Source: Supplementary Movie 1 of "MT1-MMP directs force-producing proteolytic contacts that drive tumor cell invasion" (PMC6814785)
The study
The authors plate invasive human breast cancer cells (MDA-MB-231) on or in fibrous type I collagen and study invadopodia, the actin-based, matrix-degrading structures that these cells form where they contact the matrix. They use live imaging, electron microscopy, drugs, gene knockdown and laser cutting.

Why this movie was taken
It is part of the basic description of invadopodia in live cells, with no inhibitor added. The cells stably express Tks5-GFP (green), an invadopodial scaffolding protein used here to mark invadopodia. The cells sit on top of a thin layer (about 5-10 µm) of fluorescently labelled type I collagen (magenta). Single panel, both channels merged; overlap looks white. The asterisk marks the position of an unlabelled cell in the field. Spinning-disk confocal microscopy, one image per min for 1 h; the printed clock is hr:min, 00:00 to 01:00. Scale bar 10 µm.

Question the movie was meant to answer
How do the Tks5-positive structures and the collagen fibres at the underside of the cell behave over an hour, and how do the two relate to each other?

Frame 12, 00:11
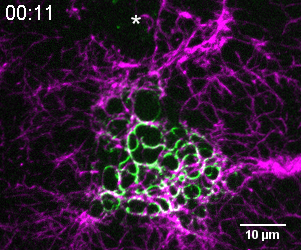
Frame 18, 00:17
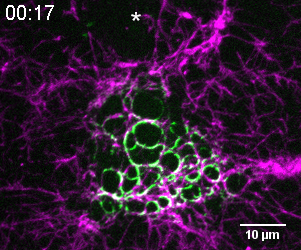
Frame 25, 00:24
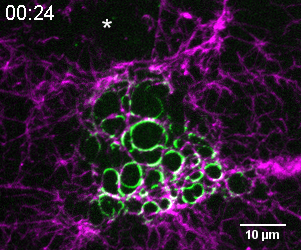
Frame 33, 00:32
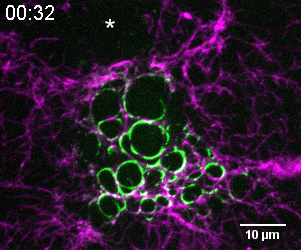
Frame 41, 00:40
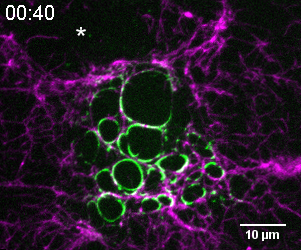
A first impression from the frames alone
A free Tks5 arc keeps its curved shape for about nine minutes without visible collagen, then swings onto another strand. Seen: after the rim opens at 00:22-00:23 the right-hand arc ends free in the lumen, stays curved with almost no detectable collagen until 00:32, then relocates to a thin strand further out by about 00:33. Established: Tks5 is a membrane-associated scaffold linked to branched actin. Inference: the invadopodial cortex may have its own stiffness or shape memory and can outlive its template, or an undetected, thinned or unlabelled fibre supports it. The quick swing implies that something restrained it until then.

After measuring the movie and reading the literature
A loose invadopodium edge stays curved, then snaps outward
In one event in one movie, a curved edge of a cancer-cell invadopodium lasted about ten minutes with almost no collagen signal along it, but thin collagen strands met its tip until two to four minutes before it moved onto the next strand, so it was not free for most of that time.

The deciding tests (neighbouring z-planes, a label-free collagen signal, actin and membrane labels, cutting a strand at the tip) could not be run. What follows rests on one arc in one movie.

Invadopodia of these cells line the inner side of collagen fibres and push them outward, so a piece of Tks5 arc that keeps its curve without a fibre would be a surprise. The arc the first reader saw is real. From frame 24 to 32 it is about 4 µm long, its radius is 2-3 µm and it moves sideways by about 0.24 µm; drift is negligible. Between frames 32 and 34 it shifts 1.7 µm outward and lands on a collagen strand already there. Its collagen excess is 1.3-2.5 counts, against 9-19 for that strand; in frames 30-33 it is not clearly above a lumen control, and bleed-through may account for some of it.

Two parts do not hold. The arc was collagen-poor before the rim opened. And its tip was not free for nine minutes: two faint collagen strands meet it in frames 24-30, one carrying faint Tks5. They fade or move off in frames 30-32 and the swing follows at 33-34. The order is seen; that the strands carried load or were cut is inferred, and a residual signal at frame 32 blurs the timing.

The likeliest reading is a thinned or out-of-plane fibril with fine tethers, whose loss let the arc go, as in the paper's rupture and recoil (mean initial velocity 3.1 µm/min). A lobe edge held by active actin and membrane tension remains possible. Shape memory needs to cover only two or three frames, and the arc may even open slightly then (radius 2.4 to 2.9 µm, confounded by a changed end point).

Of three arcs measured in two other movies, none stayed at lumen level (Movie 2; Movie 7). In one Movie 2 fragment collagen and Tks5 fade together. Against my reading, the distal part of the Movie 7 arc was nearly collagen-free in one frame (18 against 12).

The paper partly shows the event. Fig. 2b projects this very ring: the arc is in the Tks5 panel at 30 minutes, has no counterpart in the collagen panel, and lies further out at 40 minutes. The legend speaks only of radial expansion. Five searches found no report of a Tks5 arc outliving its collagen. What is left as new is small: one released, nearly collagen-free arc that stays curved for two to three minutes.

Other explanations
1. Edge of a protruding lobe in a collagen pore, held by membrane tension, cytoplasm and active actin, with little need for fibre (about 20%). For: diffuse GFP is 27 on the concave side and about 21 just outside in frames 25-29, and this step goes once the arc joins the strand. Against: GFP outside (19-21) is also above background (14), so inside and outside are not cleanly separated. Untested: no membrane label.
2. Own stiffness or shape memory of the invadopodial cortex (about 12%). For: still curved in frames 31-33 with on-arc red near null. Against: only 2-3 frames in one event; 0 of 3 arcs elsewhere stayed at lumen level; in one Movie 2 fragment Tks5 and collagen fade together; the fitted radius may rise from 2.4 to 2.9 µm as the strands fade (confounded). Untested: no actin label, no matched CK-666 arc.
3. Focus change or projection effect hiding a fibre (about 8%; can combine with the best reading). Stacks were 11 planes at 0.5 µm; how the shown image was made was not found. Against: neighbouring strands stay visible and xy drift is 0.3 px or less, which does not exclude a z-shift.
Noise, splice or repeated frames: none found.

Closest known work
Nearest: PMC6814785 (source, opened). Same cell and ring; rupture on a visible fibre followed by recoil and invadopodia disassembly (Fig. 2c,d). Left as new: in one event a collagen-poor arc stays for minutes, with faint strands at its tip, and then shifts onto another strand instead of disassembling.
PMC7480108 (opened at passages): curved TKS5 versus straight TKS4 invadopodia, curvature proposed to matter for force; nothing on persistence without collagen in those passages.
PMC10709148 (opened at passages): invadosomes on bent and caveolae on straight fibril segments; there curvature belongs to the fibril.
PMC4745666 and PMC8185649: seen only as search results, leads only. Five title-and-abstract searches gave no report of a Tks5 arc keeping its shape after losing collagen.

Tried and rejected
First trace (threshold and skeleton) gave unstable lengths and a null contaminated by the bright rim; replaced by a minimum-cost path and local ridge excess. Nine-minute free tip: rejected. Movie 7 and Movie 2 as repeats of collagen-free arcs: not supported, except one frame of Movie 7 with a low distal value. Diffuse-GFP step as a test of cell edge: suggestive only. Movie 6 as a stiffness test: no matched arc. Drift, repeated frames and saturation checked. Not done: Movie 3 (GM6001), z-planes, bleed-through in Movies 2 and 7.

